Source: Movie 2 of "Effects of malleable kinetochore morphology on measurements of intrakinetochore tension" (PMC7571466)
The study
The authors compare kinetochores, the chromosome structures that attach to spindle microtubules, in human RPE1 cells and Indian muntjac cells, whose kinetochores are unusually long. They measure distances between kinetochore proteins with and without drugs that act on microtubules, such as Taxol, which suppresses microtubule dynamics.

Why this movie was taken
It records the response of Indian muntjac cells to long exposure to Taxol; a companion movie shows RPE1 cells under the same conditions. The cells are a cultured hTERT-immortalised Indian muntjac line. Taxol (5 µM) was added 30 min before filming, so it is present throughout; there is no untreated panel. Single panel, transmitted-light phase contrast, 10× objective, 37°C, no fluorescent marker. The paper recognises mitotic cells by their characteristic round shape. Images were captured every 2 min; some consecutive frames in the file look identical. The printed clock is hours:minutes, from 00:00 to 48:00. Scale bar 50 µm.

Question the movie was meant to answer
How does prolonged Taxol treatment affect the division and fate of Indian muntjac cells, and how does this compare with human cells?

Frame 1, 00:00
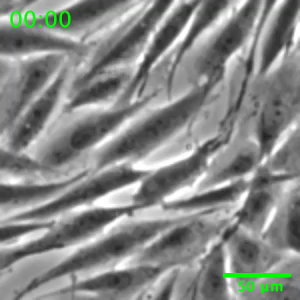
These are Indian muntjac fibroblast-like cells, immortalised with telomerase. Their genome is packed into only six or seven very large chromosomes, some carrying unusually long kinetochores. A dividing cell normally rounds up, condenses its chromosomes and builds a spindle whose microtubules grow and shrink until every kinetochore is attached. Unattached kinetochores keep the spindle checkpoint on; once they are satisfied, the checkpoint releases anaphase, and the daughters flatten again. Taxol binds along microtubules and suppresses this turnover. In other mammalian cells, that typically prolongs mitosis, after which a cell may die, divide abnormally, or slip back into interphase without dividing. The film asks which course muntjac cells take, and how long they stay rounded.

About 30 minutes into Taxol, essentially the whole population is in interphase. The cells are flat, stretched and packed side by side in near-parallel arrays, as adherent fibroblasts are when crowded, and several show an intact oval nucleus with dark nucleoli, structures that disassemble in mitosis. No cell has the rounded, bright-rimmed form of mitosis. The drug has therefore not collapsed cell shape or adhesion, although it has probably begun to stabilise the interphase microtubules, which phase contrast cannot show. Its mitotic effect should appear only as individual cells enter division.

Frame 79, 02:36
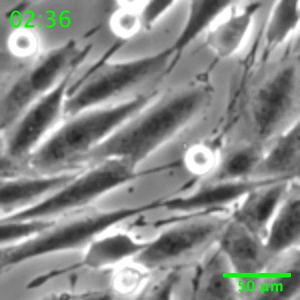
Muntjac cells are now entering mitosis one by one, and those that entered first are not leaving it. The central spindle-shaped cell pulled in its ends and was rounding by 00:24, was a compact sphere by 00:54, and is still one at 02:36, with no furrow or re-spreading in between. About four cells near the upper edge were round by 01:24; two are still in view and round, while the others have shifted past the edge, so their fate is unknown. One cell near the lower edge has just rounded and others are contracting. This staggered entry fits an unsynchronised population.

Rounding comes mainly from weakened adhesion and a tense actomyosin cortex under mitotic kinases, so Taxol need not block it. At least 1 h 40 min as a sphere suggests delay: mammalian mitosis often takes under an hour. Probably the damped microtubules leave some kinetochores improperly attached, keeping the checkpoint on and anaphase blocked, although phase contrast cannot show this. The smooth, unblebbed outlines argue against death so far. Most neighbours stay flat, as expected if the effect depends on mitotic entry.

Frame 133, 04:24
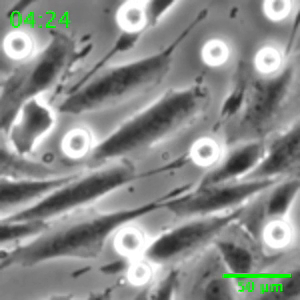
Mitotic cells are accumulating because muntjac cells keep entering division and none is seen leaving it. About five spheres have become ten, while no tracked round cell furrows, re-spreads or blebs. The central cell has now been spherical for about three and a half hours since 00:54, which strengthens the case for a mitotic arrest, probably held by a checkpoint still sensing faulty kinetochore attachments or tension.

Entry itself looks normal. The left-of-centre cell is flat and elongated at 03:12, pulls in its ends by 03:30, is angular at 03:48 and is a sphere by 04:06. Its left neighbour is now retracting, perhaps the next to enter. Such rounding in under an hour shows that adhesion loss and cortical contraction still work under Taxol, placing the block after entry. Rounding cells leave thin, beaded strands, probably retraction fibres that keep them anchored. The remaining flat cells probably have not yet reached mitosis.

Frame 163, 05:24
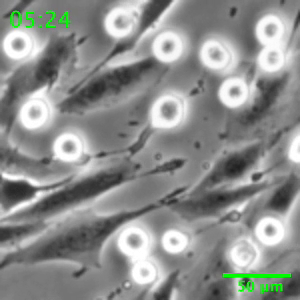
Entry into mitosis continues while exit still does not occur, so arrested muntjac cells are accumulating: ten spheres have become about sixteen, and no round cell furrows or re-spreads. The left neighbour flagged earlier did enter. The cell below the centre is still elongated at 04:42, contracts by 04:54 and is round by 05:06, while the long central cell goes from stretched at 04:54 to round at 05:24. Such 20–30 min rounding suggests the actomyosin cortex is fully competent under Taxol; strands left behind probably mark surviving attachment sites.

One extra sphere appears already round near the top at 04:42, so it probably drifted in. The first arrested cell leaves its place after 04:54, is part of the way along at 05:00, and by 05:06 sits about 35 µm away as an intact sphere. It is now weakly anchored, and its arrest can be followed to the end of this interval, about four and a half hours after it rounded. Intact outlines give no clear sign of death.

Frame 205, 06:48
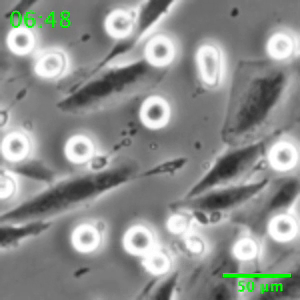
Muntjac cells keep entering mitosis, but one rounded cell has now left simple arrest, apparently through violent cortical failure. The small sphere in the lower centre became round only at 05:06. It has protruding lobes by 05:54, separates into two main bodies by 06:00, and is bright bodies and small vesicles by 06:48, so it broke down within an hour of rounding, long before any cell that has been arrested for hours. Uncontrolled actomyosin contraction probably drives this lobing. It could be apoptosis or a chaotic, multi-lobed attempt at cytokinesis; re-spreading of the pieces would favour division.

A sphere near the upper right, round since about 02:54, lengthens into a capsule over the 84 minutes without a furrow. That is much slower than normal anaphase elongation, which takes minutes, so abnormal exit or a changing cortex is possible, but unproven.

At least three flat or contracting cells round up, the broad lower-left one mostly between 05:36 and 06:06 and one at the upper left by 06:42, so entry stays intact. Most other spheres keep smooth outlines. Their number barely rises partly because loosely anchored upper-right spheres shift and some drift out of view, which should not be counted as mitotic exit.

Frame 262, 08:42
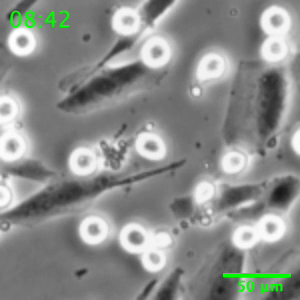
Muntjac cells still enter mitosis, but a few arrested ones now have an unstable cortex. The capsule near the upper right becomes a large body joined by a narrow neck to a small bright lobe by 07:06–07:12. The lobe then pinches off within minutes, while the main body shortens to a teardrop and keeps that shape to 08:42. The two parts are very unequal and neither spreads, so this is not a productive division; it looks more like a shed bleb, although an aborted, off-centre cytokinesis is possible. The central sphere becomes oval, is pear-shaped by 07:42, shortens, lengthens again around 08:00 and is compact by 08:24, with beaded debris or membrane tethers between it and its neighbour. Such repeated bulging probably reflects uneven actomyosin contraction pushing cytoplasm into weak cortex; early death remains possible.

The pieces of the cell that broke up earlier stay bright and vesiculated, and one now sits over a flat neighbour. Without re-spreading after two hours, productive division looks less likely, though death is unproven.

The flat right-of-centre cell contracts by 07:24 and is round by 07:42, so entry still works. Most other spheres stay smooth, consistent with continuing arrest; some drift across the field edges, so counts alone mislead.

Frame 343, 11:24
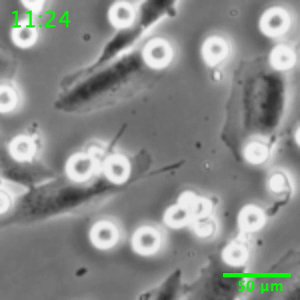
Most arrested muntjac cells remain rounded, and still none can be seen completing division or slipping back to a flat interphase shape. The two spheres beside the upper elongated cells and the one at lower left stay smooth for this whole 2 h 42 min, so mitotic arrest remains the likeliest state, probably with checkpoint signalling sustained.

Other rounded cells stay unstable. The central cell, oval at 08:42 and egg-shaped at 09:36, is nearly spherical by 11:24, whereas the upper-right cell remains a teardrop with its fragment beside it. A sphere at the upper left throws out lobes around 10:18–10:30, then re-forms as a smaller sphere by 10:42, perhaps having lost cytoplasm. The pieces of the broken-up cell swell into pale, angular lobes at 09:06–09:36, then appear to gather with a neighbouring sphere into a bright cluster. More than five hours without re-spreading makes death more likely than productive division.

A right-hand flat cell darkens as it contracts at 10:18 and is a bright sphere by 10:42, leaving a beaded strand behind, as in earlier mitotic entries. It bulges from 11:12, within half an hour of rounding, so its rounded state is already unstable.

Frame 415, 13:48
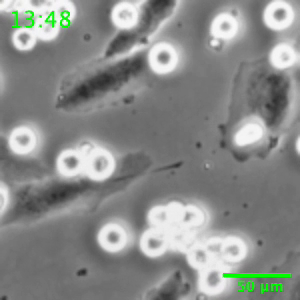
Muntjac cells are still entering mitosis nearly 14 hours into filming, and no completed division or return to a flat interphase shape is visible. The broad lower-right cell narrows to a bright-edged, stretched form by 12:12 and is a sphere by 12:36, so contraction still works. It ends beside other spheres gathering into a chain. They probably pull together through sticky surfaces and retraction strands, since mitotic cells are weakly anchored. New spheres at the upper left probably drift in.

Cortical instability continues. Both cells of the central pair bulge at 11:36 and the left one is strongly lobed until about 11:54, yet smooth spheres occupy both places by 13:00. Re-rounding need not mean recovery: in other cells dying by apoptosis, violent blebbing is followed by fusion of the fragments into a rounded body (PMC6994697). The upper-right cell loses its pointed tip only after about 12:36.

The recently rounded strand-trailing cell joins the chain around 12:00 and becomes pale and vesiculated by 12:24–12:48, making death likelier. The bright body over the right-hand flat cell elongates by 13:24 without separating, leaving its fate open. Most isolated spheres stay smooth, consistent with prolonged arrest.

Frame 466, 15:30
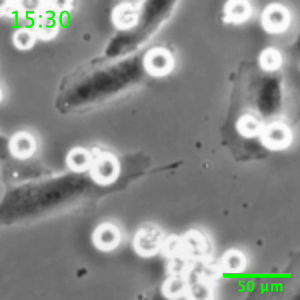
Two long-rounded muntjac cells now show a change that simple arrest does not explain: their once even surface or interior becomes mottled. The left sphere of the lower cluster turns from smooth to granular by 14:42 and is strongly speckled by 15:30. The sphere beside the uppermost elongated cell, already faintly uneven at 13:48, follows by 14:54. Surface blebbing at the start of death is likely, but slippage with nuclear envelopes re-forming around scattered chromosomes is possible; re-spreading would favour slippage.

Cortical bulging remains reversible elsewhere. The right-hand cluster cell is pointed at 14:54 but round by 15:12, and the bright body over the flat cell is lobed at 14:06–14:54, then round. The sphere now beside that body drifted in from the right, so the pair is not a division.

The flat cell beneath them draws its dark central body together while its thin margin stays spread, perhaps an early contraction. The cluster compacts and shifts downward, hiding individual fates. Several isolated spheres stay smooth, so arrest probably persists there.

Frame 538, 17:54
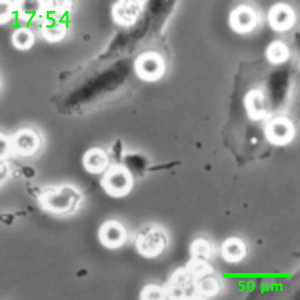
The large elongated muntjac cell below the central pair loses its hold on the substrate and contracts, probably entering mitosis about 17 hours into filming. It is still spread, with dark nucleoli, at 15:30. By 17:06 its edge is scalloped, by 17:30 it curves inward between remaining anchors, and by 17:54 the cell is compact, trailing beaded strands. This suggests actomyosin tension pulling against adhesions that release unevenly. Because it is still lobed rather than a smooth sphere, interphase death remains possible. The thin sheet beyond the pair contracts separately into a dark lump, perhaps cytoplasm severed from this cell.

Meanwhile a rounded cell at the upper right convulses. From 16:00 to 16:30 a mass of bright lobes and vesicles boils there, yet a smooth sphere occupies the place by 16:42. In apoptosis elsewhere such a ‘dance of death’ can end with fragments fusing into a rounded body (PMC6994697), so this may be death rather than recovery, although crowding at the field edge leaves identity uncertain.

The two mottled cells stay round and grainy; more than two hours without re-spreading gives slippage no support. One body over the right-hand flat cell becomes crescent-shaped by 17:54. Several smooth spheres persist, consistent with continuing arrest, and no completed division is visible.

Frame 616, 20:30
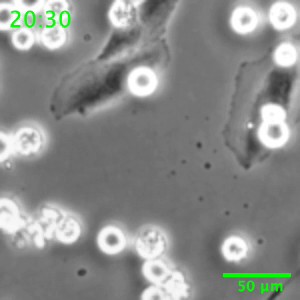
The large contracting muntjac cell completes its rounding by 18:18, pulling in a smooth body from beaded strands, which favours mitotic entry over the interphase death I left open. The freed cell then drifts into the central pair, touching it by 19:30.

The pair's right sphere is already failing: it has a spur and an uneven interior by 18:06, is pear-shaped by 18:18, granular by 19:12 and lobed by 19:36. By 20:06 it is breaking into lobes and vesicles between its two partners. The newcomer still shows a dark-centred ring beside them, so it probably survives at first, while the pair's small left sphere turns grainy from 19:54 and is a mottled body at the end of the cluster by 20:30. After many hours rounded, this suggests actomyosin-driven blebbing during apoptosis, although contact partly hides which cell breaks.

The left-hand sphere becomes coarsely mottled between 18:18 and 19:12, matching the two mottled cells, which still have not re-spread after about six hours. Death therefore looks likelier than slippage. Over the right-hand flat cell, the right sphere is lobed at 18:48 but round again by 20:30, which need not mean recovery. Other spheres stay smooth, and the flat cells remain spread, probably still in interphase.

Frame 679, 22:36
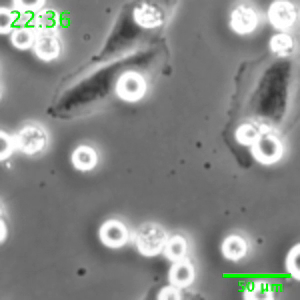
Arrested muntjac cells are now changing their surface or interior in greater numbers, still without dividing or re-spreading. At the upper right, the left sphere stays ring-like and smooth until 21:30, then is grainy by 21:54 and remains so. Its smaller neighbour turns granular from about 21:00–21:30, and the third looks less even by 22:36. This onset, after hours rounded, suggests early death-related blebbing. The earlier mottled cells remain round and grainy, so slippage gains no support.

Roughness is not a one-way change, however. The lobed cell in the lower cluster is round again by 21:30. The mottled body at the end of the convulsing cluster smooths at 20:54, and a small smooth sphere stands alone nearby by 21:00, probably the same body. It may have recovered, but apoptotic fragments can also fuse into a rounded body (PMC6994697), so smoothness alone no longer shows continuing mitosis. The other fragments, and a ring-like neighbour among them, drift out of view.

Over the right-hand flat cell, one body lobes, stretches by 21:54 and ends as a small sphere with bright lobes, so division remains unproven. Large spheres drift in at the lower right. The flat cells stay spread, probably in interphase.

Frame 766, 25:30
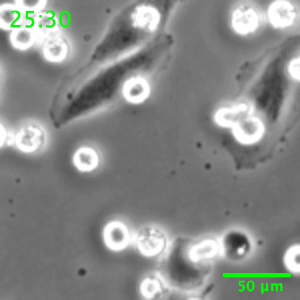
One long-rounded muntjac cell appears to leave mitosis without dividing, the first convincing sign of slippage in this film. A sphere in the lower chain is still compact at 23:54. By 24:00 it has opened into a bulkier cell with a ragged edge, which has a dark centre at 24:06, spreads through 24:30 and has a ruffled margin by 25:00. No sphere is left over in the chain and no sister appears, which makes a crawling neighbour less likely. Falling mitotic kinase activity, probably through slow cyclin B loss, would let adhesions and protrusions return despite Taxol. Its chromosomes are probably unsegregated, but its nuclei cannot be resolved.

Nearby, a sphere still bright at 25:18 is dark with one bright inclusion by 25:30. This abrupt loss of phase contrast suggests membrane rupture and leaking cytoplasm; early flattening remains possible, and spreading would show it. At the lower right edge, a large sphere erupts into lobes and vesicles from about 23:00, and a smooth sphere occupies the place by 23:54, repeating the earlier sequence of violent blebbing and re-rounding.

The mottled cells still neither fragment nor re-spread about ten hours on. The right-hand flat cell extends a ruffled margin, so interphase motility persists.

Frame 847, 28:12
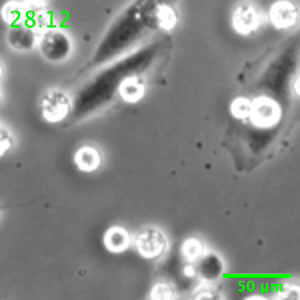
Death after prolonged arrest is now the more visible outcome, as muntjac cells seem to lose membrane integrity one after another. In the upper-left cluster, one ring-like sphere is bright at 25:36 and dark at 25:42, and loses its bright inclusion by 26:18; its grainy neighbour follows between 28:06 and 28:12. Losing phase brightness within about six minutes fits sudden rupture. The dark cell in the lower chain stays round without spreading, weakening the early-flattening alternative. Leaking cytoplasm would lower refractive index, probably as late apoptosis progresses to secondary necrosis; in other cells, membrane rupture likewise shows as a steep loss of cell mass (PMC6994697).

The mottled sphere over the upper elongated cell leaves vesicles beside it at 26:54 and 28:12, which fits continued blebbing, but its main body stays whole. In the lower chain, the elongated body over the slipped cell sheds a much smaller body by 26:42, more like a pinched-off bleb than equal cytokinesis.

The slipped cell remains spread throughout, though partly covered by neighbours at the end, which supports slippage. Several smooth spheres persist, some perhaps still arrested, while the elongated cells stay spread.

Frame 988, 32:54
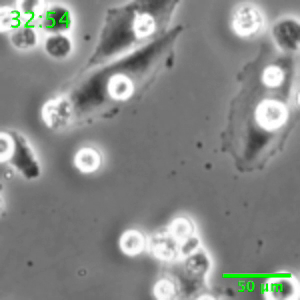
Arrested muntjac cells keep dying late and mostly without dividing. At the upper right, one of two grainy spheres is bright at 32:06 and dark at 32:12, suggesting sudden membrane leakage after hours of roughness; a third cell in the upper-left cluster darkens just as sharply between 31:36 and 31:42. The dark cells there stay round and never spread, as corpses should. The left-hand mottled sphere has a patchy outline but stays bright, so its membrane is probably still intact.

Slippage probably has a second case. At the left edge, a bright, lobed cell loses its brightness by 29:24, lies flat and dark by 29:48, grows a pointed process by 30:36 and is an elongated cell with a ragged margin by 32:06. Unlike the corpses it spreads instead of staying round. Falling mitotic kinase activity could restore adhesion; because it lies at the field edge, an interphase cell hidden beneath it remains possible. The first slipped cell still lies flat beneath the lower cluster.

Over the right-hand flat cell, the two touching bodies move about 10 µm apart while that cell's margin ruffles and shifts. Its motility probably carries them passively; no furrow supports division. The isolated central sphere stays round and bright, its state unknown.

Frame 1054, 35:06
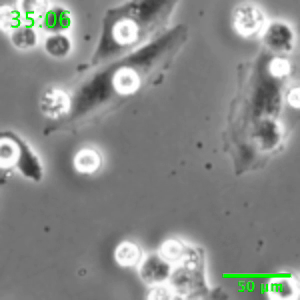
Two more long-rounded muntjac cells die, apparently by the same late membrane failure and without dividing. The large sphere over the right-hand flat cell is still bright at 34:30. By 34:36 it is dark and granular inside a faint round rim, and by 35:06 an irregular dark body remains. Hours of apparent stability ending within about six minutes fit rupture and leakage of cytoplasm better than slippage, which should produce a widening, ruffled cell. Contact with the cell beneath leaves slight doubt.

In the lower cluster, the mottled sphere loses its brightness between about 34:00 and 34:06 and stays round, which supports surface roughness preceding death in some cells. By contrast, the mottled sphere over the uppermost elongated cell smooths into an even ring by 34:06, so roughness can also subside. The smaller body over the flat cell remains bright, so neighbours fail independently.

The left-edge cell keeps a spread, tapered form, consistent with slippage, although its origin remains uncertain. The flat cells still ruffle and hold their shape, so Taxol's lethality continues to fall mainly on rounded cells. The isolated sphere is still bright and intact; because it emerged from the convulsing cluster, it may be a dying cell's re-formed body rather than an arrested one.

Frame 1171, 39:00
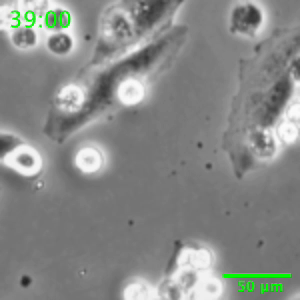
Membrane failure continues to claim muntjac cells that rounded long ago, with no completed division visible. The ring-like sphere over the uppermost elongated cell turns grainy by 35:42 and loses much of its brightness around 36:18; its contrast briefly recovers, but it is dark and granular from 37:42. Its earlier smooth ring therefore did not mean that it had recovered. The upper-right sphere stays bright and grainy until 38:36, then is dark by 38:42. If it is the one already grainy near 22 h, a rough surface can precede lysis by many hours. The body that darkened just before this interval stays round without spreading, which supports death.

The left-hand mottled sphere remains bright and round, so its membrane is probably still intact.

The elongated cell beneath it widens its narrow tip into a fan, so protrusive actin still works under Taxol. At the left edge, the spread cell withdraws its tapered tip while the overlying sphere becomes oval, then teardrop-shaped, probably through traction or uneven cortical tension. The isolated sphere stays round and bright, which shows an intact membrane but not whether it is still in mitosis.

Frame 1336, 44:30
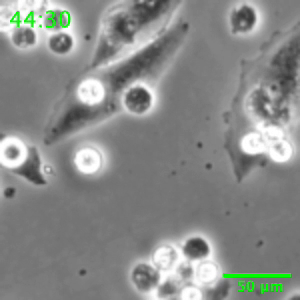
Rounded muntjac cells continue to die by losing membrane integrity, and no division completes. The smooth sphere beside the long central cell is bright and ring-like until 40:36, but dark with one bright inclusion at 40:42. It loses the inclusion by 41:42 and stays round without spreading, so leakage of cytoplasm fits better than slippage. In the lower cluster one cell darkens in the same way between 42:18 and 42:24, also with a transient inclusion; other dark bodies there were already dark or come into view as the cluster shifts.

The left-hand mottled sphere becomes brighter and more even, keeping only a notch at 43:36 and a few dark spots at 44:30. Long-lasting roughness therefore does not reliably mark imminent rupture; subsiding blebbing or shrinkage could explain this change.

Interphase cells remain motile: the left-edge cell extends a pointed process under its sphere, which rounds up again from its teardrop shape, supporting traction or reversible cortical tension. The right-hand flat cell probably carries the bodies shifting over it. The isolated sphere stays round and bright, its state still unknown.

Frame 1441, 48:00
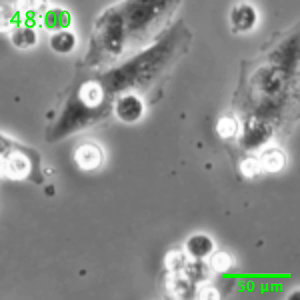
No further bright muntjac cell clearly lyses before filming ends, and none divides. Over the right-hand flat cell, three bright bodies line up by 45:42, then one separates from the other two by 46:18. All three stay bright, so their membranes are probably intact. Their gradual separation as that cell's pointed tip thins suggests passive transport rather than cytokinesis. A dark granular mass appears between them, perhaps debris from the earlier corpse or gathered cytoplasm of the flat cell.

The left-hand sphere, mottled for many hours, is an even ring by 45:06 and stays so, showing that roughness can subside, whether or not the cell is still alive. In the lower cluster a dark corpse fades from view between 46:24 and 46:48 as the cluster regroups, so it is displaced or covered rather than clearly lost. Elongated cells reshape their margins, and the left-edge cell broadens around its sphere, so actin-based motility survives.

Across 48 hours, muntjac cells mostly undergo prolonged rounding, often followed by late death, with slippage apparently rare. The isolated sphere ends bright and round, but spots and notches have appeared at its surface since about 46:00, so its fate is unresolved. Comparison with human cells needs the RPE1 movie.

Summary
In mitosis, muntjac cells release most of their adhesions and tense the actomyosin cortex to become spheres. Anaphase normally waits until dynamic microtubules have attached every kinetochore. At 00:00, after 30 min in Taxol, the cells were flat, several with intact nucleoli. They then entered mitosis asynchronously, often rounding within 20–30 min. About five spheres at 02:36 became sixteen by 05:24, and a minority of the cells in view were still spread by 08:42. None visibly completed division, so mitotic exit was probably blocked by sustained checkpoint signalling, although phase contrast cannot show it.

The cortex then became unstable. One cell broke up at 05:54, less than an hour after rounding; one pinched off a small lobe at 07:12; and others convulsed at about 11:40, 16:00, 20:00 and 23:00, several leaving a smooth, round body afterwards. Surfaces turned granular from about 14:42. One probable slippage, without division, followed at 24:00–25:00, and a second, less certain, at the left edge from 29:24. From 25:30 onward, bright spheres abruptly turned dark and stayed round, probably through membrane rupture during death. At 48:00, corpses, bright spheres and a few motile flat cells coexisted. Late bright spheres need not still be mitotic, because a dying cell can also stay round and bright.

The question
The movie answers the muntjac part partly. Prolonged Taxol permits entry into mitosis but prevents visible productive division. Most cells that round stay so for many hours, and many die late. Frames 00:00 and 08:42 show the shift from flat to round; 17:54 shows smooth and mottled spheres together; 32:54 and 48:00 show the accumulating dark corpses. Slippage appears rare. Death and slippage are the two routes known from other arrested cells, and they compete within single populations (PMC3006339).

The companion RPE1 movie shows a broadly similar course. Flat human cells round up in growing numbers, stay round for many hours, bleb violently from about 19:30, and leave debris over surviving flat islands at 48:00. The area covered by bright, mostly rounded cells peaks near 6 h and stays high to about 24 h in the muntjac field, and peaks near 18 h in the RPE1 field, then falls by roughly half in both. The fields differ in crowding and drift, and single RPE1 fates were not followed, so this suggests similar arrest and death rather than a measured species difference. Arrest length and outcome proportions cannot be measured reliably, because cells drift, cluster and leave view, and no marker reports mitotic state. Without an untreated control, Taxol's causal role is inferred.

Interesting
First, surface behaviour does not fix a cell's fate. The left-hand sphere became smooth again by 45:06, while another smoothed by 34:06 and still lysed by 38 h. In apoptosis elsewhere, violent blebbing can end with fragments fusing into a rounded body that later ruptures (PMC6994697), so smooth spheres may be dying cells rather than recovered ones. I am confident of the changes but not their cause. Annexin V, a caspase reporter and a membrane-exclusion dye would separate these.

Second, brightness is often lost within about six minutes after many hours of rounding, in at least seven cells, sometimes leaving a brief bright inclusion. This suggests secondary necrosis with trapped cytoplasm or vesicles; I am fairly confident of rupture but unsure of the inclusion. Dye entry and a cytosolic GFP could time leakage, and a caspase inhibitor could test whether apoptosis precedes it.

Third, several flat cells, notably the upper elongated and right-hand ones, appear never to round yet remain motile to 48:00. They may be cell-cycle arrested, or simply slow; some could have slipped earlier unseen. Persistence is clear, cell-cycle state unknown. A FUCCI reporter plus H2B and EdU labelling would distinguish these.

